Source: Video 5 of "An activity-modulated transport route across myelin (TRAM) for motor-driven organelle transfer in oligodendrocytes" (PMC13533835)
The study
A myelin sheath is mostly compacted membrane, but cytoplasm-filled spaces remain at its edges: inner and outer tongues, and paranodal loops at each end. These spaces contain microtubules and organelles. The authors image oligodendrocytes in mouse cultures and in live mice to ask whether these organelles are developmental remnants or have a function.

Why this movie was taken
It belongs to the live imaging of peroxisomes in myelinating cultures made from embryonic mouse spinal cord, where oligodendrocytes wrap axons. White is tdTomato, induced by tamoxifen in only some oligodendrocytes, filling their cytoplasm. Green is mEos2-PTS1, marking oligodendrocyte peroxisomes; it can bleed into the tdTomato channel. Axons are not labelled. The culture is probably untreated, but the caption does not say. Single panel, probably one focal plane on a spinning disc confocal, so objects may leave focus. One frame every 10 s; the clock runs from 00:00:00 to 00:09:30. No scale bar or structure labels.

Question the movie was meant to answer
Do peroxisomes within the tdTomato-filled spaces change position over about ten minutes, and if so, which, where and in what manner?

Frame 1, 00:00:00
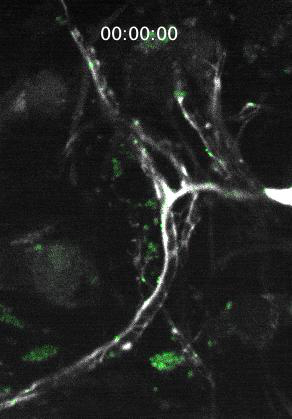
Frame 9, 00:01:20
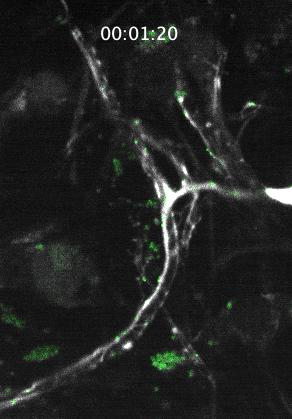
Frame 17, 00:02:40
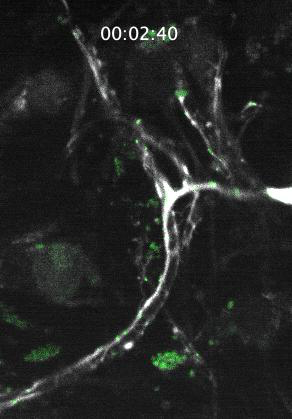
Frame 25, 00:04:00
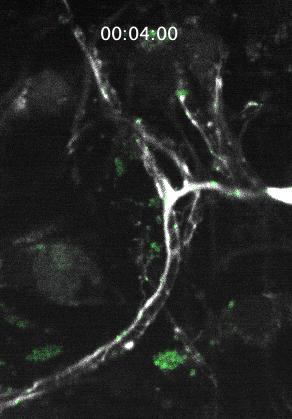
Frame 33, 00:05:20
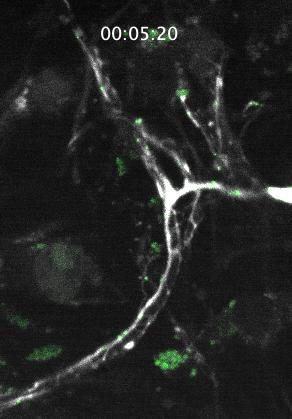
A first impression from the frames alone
Peroxisome traffic enters a probable paranode, signal persists there for minutes, and traffic leaves on the opposite side. Seen: one mEos2-PTS1 punctum runs into the end by about 00:50. Between 01:30 and 05:20, punctate signal appears intermittently at one side of the end or the other. From about 06:40 a dimmer punctum leaves from the edge opposite the arrival side and moves back toward the fork. Established: paranodal loops contain cytoplasm and microtubules and wind around the axon. Inference: a peroxisome may travel round the loops and exit, so the paranode would be a slow through-route rather than a dead end, with a transit of roughly six minutes. The identity of the organelle was not followed continuously, and a weak spot was already at the end during the first run.

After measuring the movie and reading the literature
Organelle loops through myelin edge and heads back
In one filmed case, a small organelle runs out to the end of a myelin sheath, signal appears now on one side and now on the other for about six minutes, and an organelle then heads back towards the cell, which is exactly what the authors made this movie to show.

The decisive tests cannot be run: the organelle cannot be followed without breaks in this single-plane movie, and nothing labels the paranode. What follows rests on one event.

The observation is real. In the main movie a bright green punctum runs along the upper sheath in frames 1-6 and vanishes as it reaches the bright end; signal then reappears there in episodes, and a dim punctum later travels back. The authors' zoom of this event, Supplementary Video 6, is cleaner and runs three frames later. After drift correction, arrival is on the left edge, signal alternates between edges, and departure starts at the right edge about 350 s later. The sides are 4-5 px apart only near the end; farther along, the two paths are 1-2 px apart and then merge.

Successive signals lie farther from the tip: about -2, -1, +0.4, +2, +3, then +6 px. The trend holds without the departure (tau 0.87, six episodes), survives subtraction of a resident spot, and is not caused by the sheath tip, which shifts slightly the other way. The outer tongue feeds the loop nearest the node and the inner tongue drains the farthest (established), so an organelle winding through should retreat in this order. I infer one peroxisome winding through the loops, at about 0.7. Episodes were chosen after viewing, steps are near one pixel, and one early pair is slightly reversed, so this is support and not proof.

The main rival is exchange. A nearly fixed spot sits at the left edge before the runner arrives and remains until about the departure. Once it is subtracted, little or no mover is visible in several intervals, including the minute before departure. The departing spot is much dimmer than the arriving one. The resident also fades, to about 0.4 of its start, so focus or bleaching explains much of that. The mechanism is untested here.

The full round trip is seen in 0 of 2 independent movies, though both are too short for it. Video 4 shows a punctum entering a sheath end, crossing to its far edge and disappearing. Video 3 shows travel towards a paranode.

The result is not new. The source paper describes this very event in Videos 5 and 6a: out by the presumptive outer tongue, through four loops, and back by the presumptive inner tongue. 'A through-route rather than a dead end' is the authors' conclusion in other words; passing stationary peroxisomes is in a legend. Only the transit time, the measured retreat and the identity gap are left, and searches found no closer independent report. It is scored low because it is the movie's stated purpose.

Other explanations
1. Swap: the runner stays and another peroxisome leaves; about 0.22. For: resident spot from zoom 4; departing spot dim (11-18 in zoom 44-52 against 53-71 at arrival); no trackable mover in 37-43. Against: the resident is still at lat -2.1 to zoom 43, just before a right-edge departure; it fades to about 0.4 of its start, so focus loss or bleaching explains much, not necessarily all, of the dimming; the signal retreats in order.
2. Unrelated punctum from another plane or an overlapping process; about 0.05. For: single plane, tangled processes. Against: it appears at the edge of the end and follows the same sheath.
3. Drift, compression or bleed-through; about 0.03. Drift is corrected; compression makes colour blocks in the main movie, but the cleaner zoom repeats the sequence.

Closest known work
PMC13533835 (opened; the source) is the nearest: same event and same conclusion, with four loops, outer-to-inner route and return towards the cell body. Its Extended Data Fig. 2a legend also covers passing stationary peroxisomes in general. Left over: the roughly 350 s transit, the measured retreat from the tip, and the identity gaps, which I did not find in the passages read. PMC7540923 (opened by passages): Tppp knock-out mice; states that lamellar microtubules enable vesicular transport into the inner sheath; the only passage returned was the abstract, with no live paranodal transit. PMC9548592 (search abstract only): an electrical model of the paranodal channel joining the tongues, not organelles.

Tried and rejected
Main-movie colour-difference montages were too compressed for the dim stages, so the zoom was used. Drift, splicing and movement of the sheath tip as causes were rejected. Entry and exit on opposite sides all along the sheath was rejected: they are apart near the end and merge further down. Following the mover without breaks failed: resident-subtracted signal is absent or near absent in several intervals. Counting Video 6 as a repeat was rejected. Passing a resident peroxisome as something new was dropped, because the Extended Data Fig. 2a legend describes motile peroxisomes crossing stationary ones.

